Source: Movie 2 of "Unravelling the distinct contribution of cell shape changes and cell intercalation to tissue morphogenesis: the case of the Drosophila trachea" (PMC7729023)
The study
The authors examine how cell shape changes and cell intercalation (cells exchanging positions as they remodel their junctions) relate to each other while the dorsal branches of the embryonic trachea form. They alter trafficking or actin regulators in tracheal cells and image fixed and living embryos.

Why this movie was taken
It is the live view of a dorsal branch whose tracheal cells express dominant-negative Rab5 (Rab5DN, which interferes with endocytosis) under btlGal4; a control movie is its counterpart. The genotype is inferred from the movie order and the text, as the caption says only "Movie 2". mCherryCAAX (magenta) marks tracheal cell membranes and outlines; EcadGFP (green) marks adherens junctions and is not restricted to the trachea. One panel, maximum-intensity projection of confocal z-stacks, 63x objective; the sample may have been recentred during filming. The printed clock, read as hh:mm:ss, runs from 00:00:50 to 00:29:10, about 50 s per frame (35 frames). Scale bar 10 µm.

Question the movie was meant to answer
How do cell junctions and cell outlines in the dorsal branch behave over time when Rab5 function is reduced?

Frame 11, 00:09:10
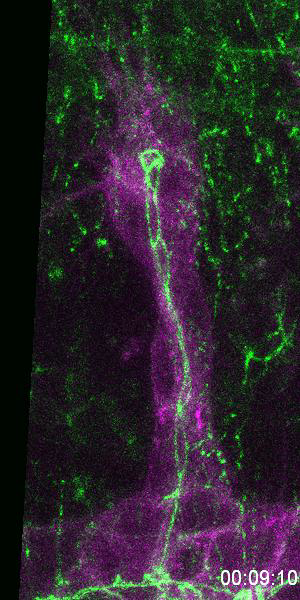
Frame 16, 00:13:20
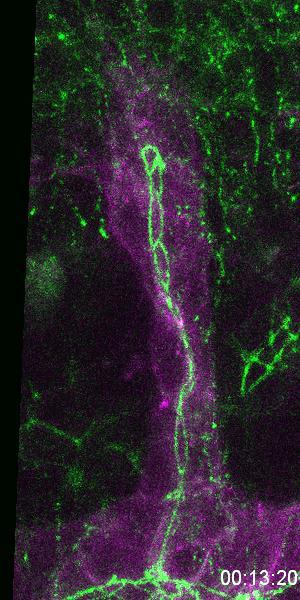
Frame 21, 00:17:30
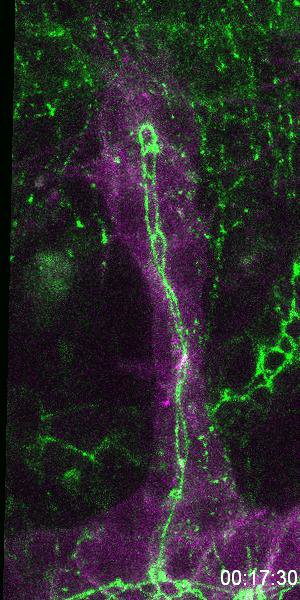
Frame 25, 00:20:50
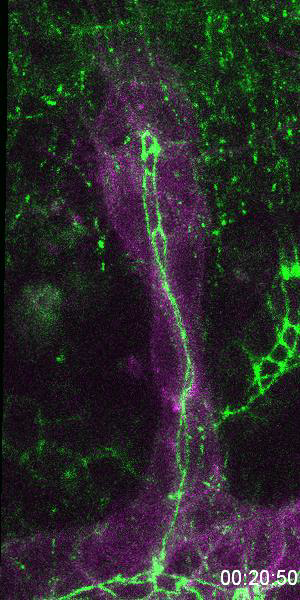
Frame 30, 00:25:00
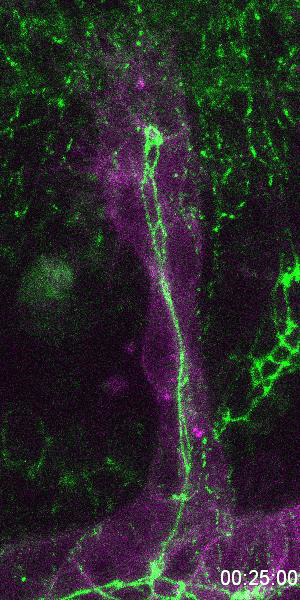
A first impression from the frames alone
Lasting elongation confined to one lower-stalk segment, where two touching loops move apart. Seen: two EcadGFP loops that touch early become separated by a mostly single-looking stretch. This stretch keeps its length while the segment below the tip ring stretches and recoils. Established: autocellular junctions form as stalk cells slide past each other and zip up. Inference: under the presumed Rab5DN condition, junction exchange can still ratchet forward at one site while neighbouring paired junctions only stretch elastically. That would make remodelling patchy along the branch, not uniformly blocked. Two unresolved parallel lines remain possible.

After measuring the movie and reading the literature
Two junction loops separate low in a tracheal branch
In the one filmed fly tracheal branch presumed to have weakened endocytosis, two junction loops that touch at first move about 3 micrometres apart within roughly ten minutes and stay apart, while the stretch above them hardly changes length; this looks like ordinary tube-cell rearrangement still going on at one place, but the film cannot show whether the junction there truly became single.

What cannot be tested comes first. Whether the new stretch is one junction needs z-sections; the movie is a projection, and both proxies lean against a finished single junction. Everything about Rab5DN here rests on one branch.

Cells of a dorsal branch begin in pairs, with two junction lines along the tube. As they intercalate, each wraps round the lumen and seals to itself, replacing the double line by a single one. Loops are what remains of the paired stretches. Rab5DN hinders this.

The first reader's event is real. Early on, the small loop at the mid-stalk bend sits directly on a longer basal loop. Between frames 7 and about 20 they part. An automated map shows two double-line bands with a mostly single-peaked gap opening between them and lasting. The gap grows from about 0.4 to 3.2 µm. The segment from upper-loop base to lower-loop foot lengthens from 6.5 to 8.9 µm, about three quarters of the branch's net gain; the 17 µm above does not lengthen (17.6 to 17.1 µm) (hand-placed landmarks). Two corrections: the stub below also lengthens by about 0.8 µm, and the tip's 'stretch and recoil' is near measurement error.

Is the stretch one junction? It carries 1.35 times the EcadGFP of both arms of the neighbouring loop, is about 1 px wider than a resolved arm, and sometimes splits. Another stretch higher up goes from double- to single-looking and partly back, so single-looking lines can hide two. On the other side, control stretches that have just become single-looking are also bright, and the loops keep closed ends facing the gap. I put progressive sealing at 60% and an unresolved pair at 35%.

The control makes the event ordinary. By eye, its proximal stalk is single while the distal stalk is still bright and looks double, its proximal segment lengthens and then holds, and small loops are left between single lines. The other two movies lack a junction marker.

The source paper already holds the main message: partial intercalation types, more defects distally, and intercalated stretches boxed beside and between non-intercalated ones in fixed branches. Stills of this branch are in figure 1e, but the separation is not noted or measured. My searches found no closer time course, though the classic papers were not retrieved.

What is left as new is small: in one branch, where the length was gained and when. 'Ratchet', 'elastic' and 'patchy because of Rab5' are untested.

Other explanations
1. Two intercellular junctions pressed together below resolution, stretched but not converted (about 35%). FOR: integrated signal 1.35x the two-arm loop, where late control single lines are 0.67-0.89x a loop; extra width; split peaks; the mid stretch changes between double- and single-looking in this same movie. AGAINST: the loops keep closed ends facing the stretch for more than 20 frames, and control stretches that have just become single-looking can be bright.
2. Change of tilt or projection (about 5%). FOR: maximum projection without z; soft early frames. AGAINST: +36% from tilt alone needs an initial slope of about 43 degrees in this one segment while the segment above stays constant, and the gap opens between two closed loops.
3. StackReg alignment or drift (under 1%). AGAINST: global registration cannot lengthen one segment and leave the next unchanged.
A separate doubt, compatible with the favoured reading: Rab5DN may be weak in this branch, so that this is simply normal progress. Figure 1e labels the same branch Rab5DN and distal double lines persist to f35, but expression level is untested.

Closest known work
Nearest opened: PMC7729023 (source). Same: this branch, patchy intercalation in Rab5DN, distal bias. Left as new: only the time course of one loop separation and where the length was gained in one branch. PMC7056964 (opened, passages): Rab screen in dorsal branches, cites Rab11 as needed for junction remodelling during intercalation; the passages read have no live Rab5DN junction tracking. PMC6894751 (abstract only): Sidekick in axis-extension intercalation; different tissue. PMC8180261 (abstract only): endocytosis-linked slow intercalation in retina; different tissue. The original descriptions of tracheal junction conversion and of Rab5DN intercalation defects are cited by the source as refs 9, 11, 12 but did not come up in my searches, so they were not checked and may already show such an event.

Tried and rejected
Deciding single versus double by integrated intensity: came out against a finished single junction, but not decisive, because newly single-looking control stretches are bright and ratios vary by frame. By line width: also leans against, but about 1 px is comparable with alignment error; an unaligned first attempt gave erratic values. Elastic stretch and recoil of the tip segment: only about 0.6 µm of recoil, not claimed. 'Neighbouring pairs never convert': not claimed, since the mid stretch changes appearance. Registration artefact: rejected by constancy of the neighbouring segment. Repeat in Movies 3 and 4: no junction marker. Not run: the same hand-landmark path measurement on the control.

